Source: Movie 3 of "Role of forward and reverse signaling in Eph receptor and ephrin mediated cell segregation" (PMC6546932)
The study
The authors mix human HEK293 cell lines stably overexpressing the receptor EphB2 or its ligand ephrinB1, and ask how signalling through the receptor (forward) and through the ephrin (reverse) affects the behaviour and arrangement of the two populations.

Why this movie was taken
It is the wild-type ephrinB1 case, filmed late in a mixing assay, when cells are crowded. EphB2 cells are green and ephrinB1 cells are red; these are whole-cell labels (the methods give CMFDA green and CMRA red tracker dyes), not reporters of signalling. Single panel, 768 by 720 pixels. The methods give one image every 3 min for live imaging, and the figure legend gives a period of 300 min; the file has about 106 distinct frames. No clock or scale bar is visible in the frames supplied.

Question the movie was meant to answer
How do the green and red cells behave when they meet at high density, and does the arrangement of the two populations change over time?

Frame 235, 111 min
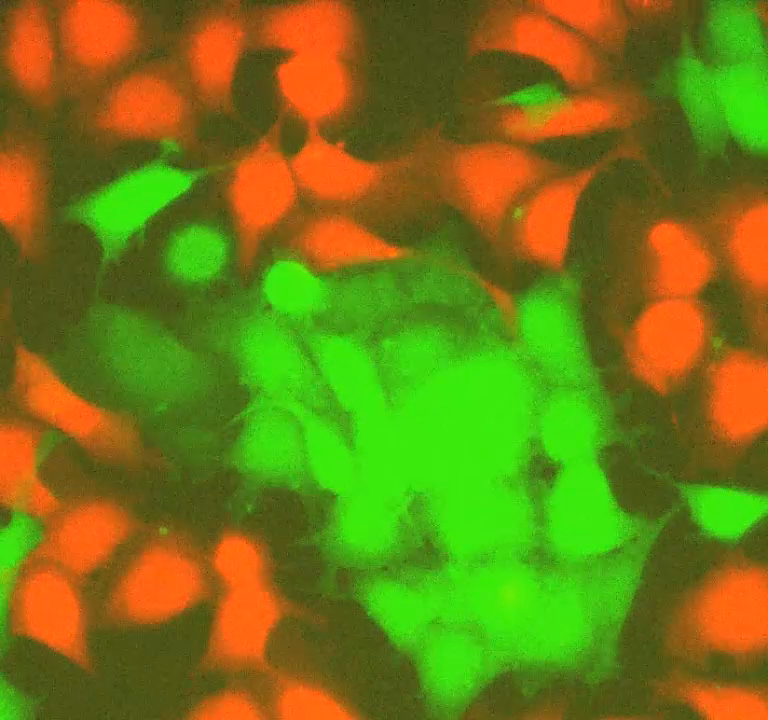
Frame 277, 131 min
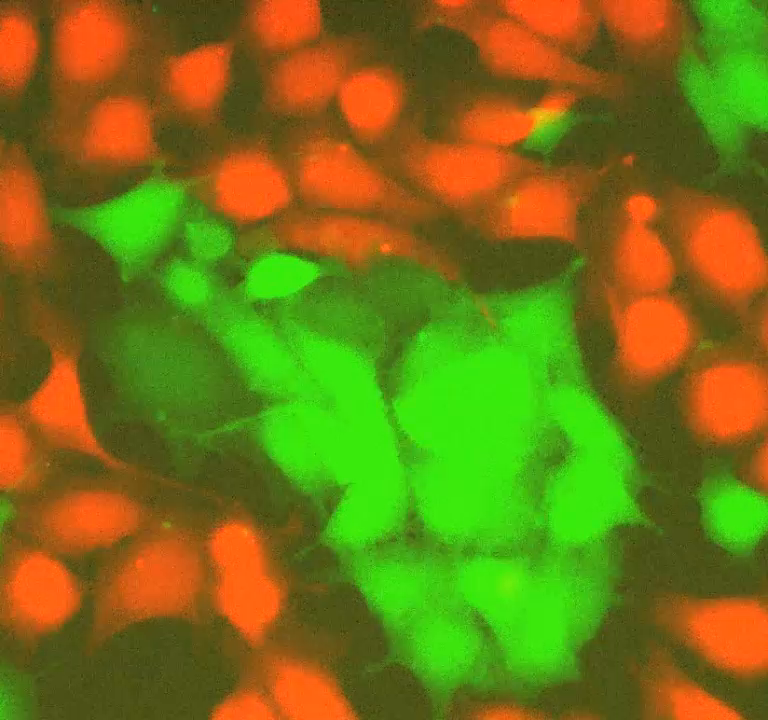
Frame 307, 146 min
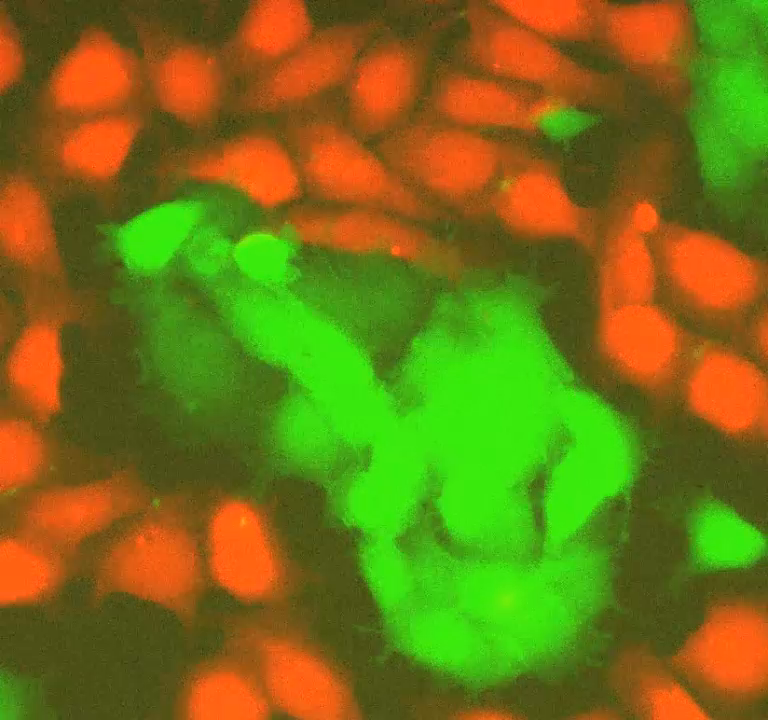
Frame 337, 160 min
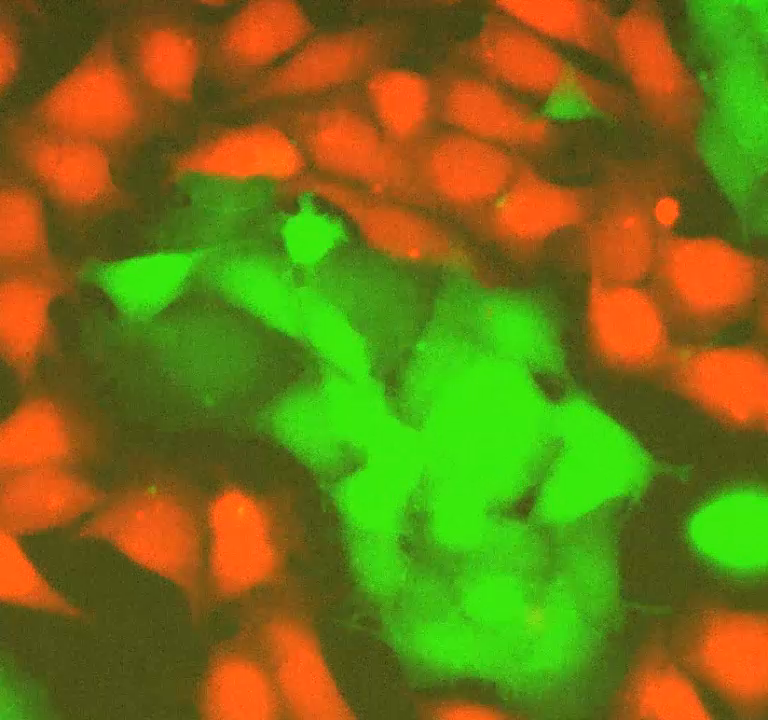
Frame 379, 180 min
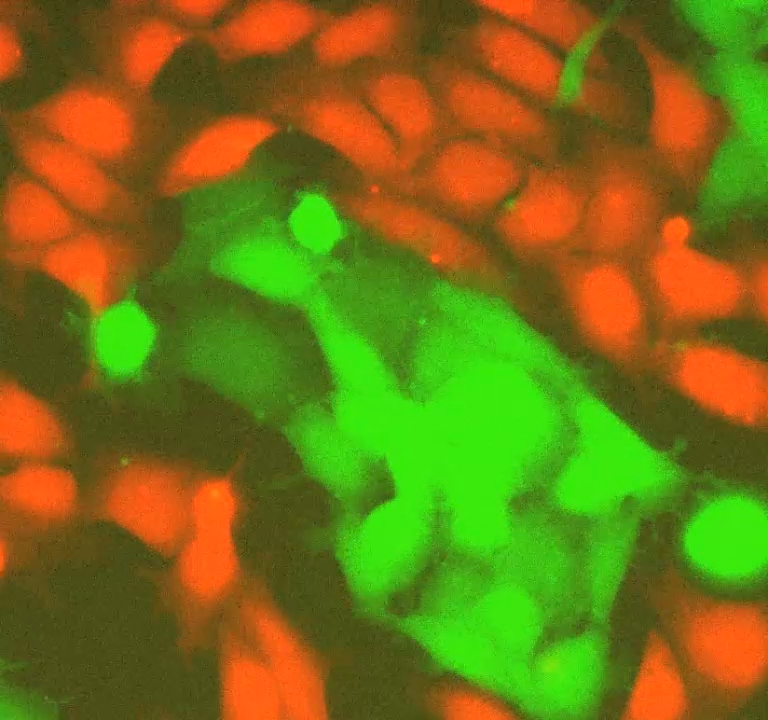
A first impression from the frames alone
An ephrinB1 cell appears to pick up an EphB2-dye particle from the gap and keep it for almost three hours. Seen: a small EphB2-dye punctum sits almost still in the gap at about 103, 111 and 120 min, near fine EphB2 fibres and just ahead of the ephrinB1 apex. The apex shifts toward it, and from 129 min a mixed-dye punctum sits on or in that apex, close to where the free one had been, which is no longer seen separately. The punctum then travels with this cell to 300 min through turning and rounding. Known: Eph-ephrin complexes can be trans-endocytosed in either direction, and cells can take up retraction debris. Inference: EphB2 material may reach ephrinB1 cells through debris left in the gap, without cell bodies meeting, which could prolong signalling after separation. A particle stuck to the cell surface looks the same at this resolution.

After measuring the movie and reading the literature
A cell picks up its neighbour's cast-off fragment
In one event, a roughly micron-sized, green-dyed speck beside an island of EphB2 cells is reached by an advancing red ephrinB1 cell, drawn onto or into it within about 10 minutes, and appears to be carried by it for most or all of the remaining 170 minutes.

What cannot be tested comes first: this is a two-colour dye movie without depth, so it cannot show whether the speck is inside the cell, whether it contains EphB2, or whether it signals. What can be tested is whether a speck of EphB2-dye in the gap is picked up by an ephrinB1 cell. One such event was seen, 1 of about 9 long-lived green specks in this movie and none clearly in three others.

EphB2 cells (green) and ephrinB1 cells (red) repel one another, leaving a gap around the green island. At 94-97 min a green fibre or lobe reaches into the lower-left gap and withdraws; by 100 min a speck remains. It stays almost still until 117 min, 8-10 um from the main green mass, and at 109-111 min looks like a bead on a fibre. The red cell's front advances, and a narrow red projection meets the speck in one or two images. The speck then moves the other way, into the red cell: from 12 pixels outside its thin edge to 13 inside in 12 min, about 0.5 um per minute, while the edge does not retreat. It then travels with the cell in the 61 remaining images.

The red cell shows no green speck beforehand and no free twin remains; the detector finds 93-100% of synthetic specks. Against the reading: the speck is faintly red even before contact; it dims late, to a level the pre-capture search could have missed; and the late track needed 16 hand seeds. Capture is secure, identity to the last frame less so.

The wider interpretation is partly supported. Transfer without cell bodies meeting was seen once, though a thin fibre may still have linked speck and donor. Internal or surface-held is an even bet: it often sits near the rim and its green returns to the free level at 206-229 min. Prolonged signalling is conjecture.

The source paper uses the movie to show stable clusters; the text and figures I opened (Figs 1, 4, S1) report no pick-up, and say endocytosis is mainly into EphB2 cells. Passage of EphB2 into ephrinB1 cells at direct contacts is established and about as frequent as the reverse (PMC6781437), and uptake of vesicles left on retraction fibres is known (PMC9023195). What is left as new is a single fragment fetched across an Eph-ephrin repulsion gap: a new case of a known kind, to be repeated with tagged EphB2, confocal stacks and an acid wash.

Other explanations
1) Stuck to the cell surface and dragged, not engulfed: about 50%. For: at 200-234 min and often after 251 min it sits at the rim of the bright body; green flux returns to 9-10 at 206-229 min, so no lasting dimming. Against: nothing decisive, no z data.
2) Trogocytosis of a fibre tip still attached to the donor: about 30%, overlapping the main reading. For: bead on a fibre at 109-111 min; green lobe 20-25 px away at 123 min. Against: no fibre seen to span from particle to island at 120-129 min, at this resolution.
3) Uptake of a migrasome-like vesicle independent of Eph/ephrin: about 40%, overlapping. For: place, about 1 um size, known behaviour. No marker, no Eph-negative control cells, so untested.
4) Chance overlap, or a pre-existing host vesicle: about 5% for the capture; about 20% for a swap of identity in the dim late phase. Against: host clean and single particle around capture. For: late z down to 5.4.
5) Bleed-through, compression or saturation: under 5% for the green speck (z 6.5-17.7 over saturated red, 134-194 min), but bleed-through may explain the faint red before contact.

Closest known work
Nearest: PMC6781437 (opened in passages; Gulp1, 2019). EphB2/ephrinB1 trogocytosis goes both ways, 47% of vesicles into EphB2 cells and the rest into ephrinB1 cells, with live imaging at contacts. Same: EphB2-cell material goes to ephrinB1 cells. Differs: tagged proteins at direct contacts. What is left as new: the material is fetched from a gap with cell bodies apart, and followed for up to 3 h; one event, internalisation unproven.
PMC9023195 (opened in passages; review): vesicles on retraction-fibre tips break off and are taken up by surrounding cells. Same geometry; no Eph/ephrin system in the passages read.
PMC5836524 (opened in passages): trans-endocytosis needed for EphB2/ephrinB1 repulsion; concerns EphB2-cell machinery.
PMC5589415 and PMC5550979: seen in search results only, not opened. PMC6781437 cites Wen and Winklbauer 2017 for ephrinB1-dependent uptake at trailing edges.

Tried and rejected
Automatic tracking failed at 183 min; replaced by viewing and hand seeds.
Directional census: Movie 3 has 13 long green tracks outside green cells and 0 long red tracks outside red cells, with similar injection recovery both ways. Not claimed as a bias: tracks are split, debris was present from the start, green-cell rims are masked, one field.
Only this particle goes from low to full red overlap (0.13 to 1.04). Some others rise partly (0.18-0.39, 0.24-0.48, 0.33-0.55) and one falls (0.37-0.18); not all were inspected.
Movie 4 has fewer green puncta (1.3 against 7.2 per frame), but also 2 long red tracks; fields differ in size and exposure, one each, so no conclusion on reverse signalling.
Upper-right green particle as a second capture: already overlaps dim red by frame 127, so pick-up not seen.

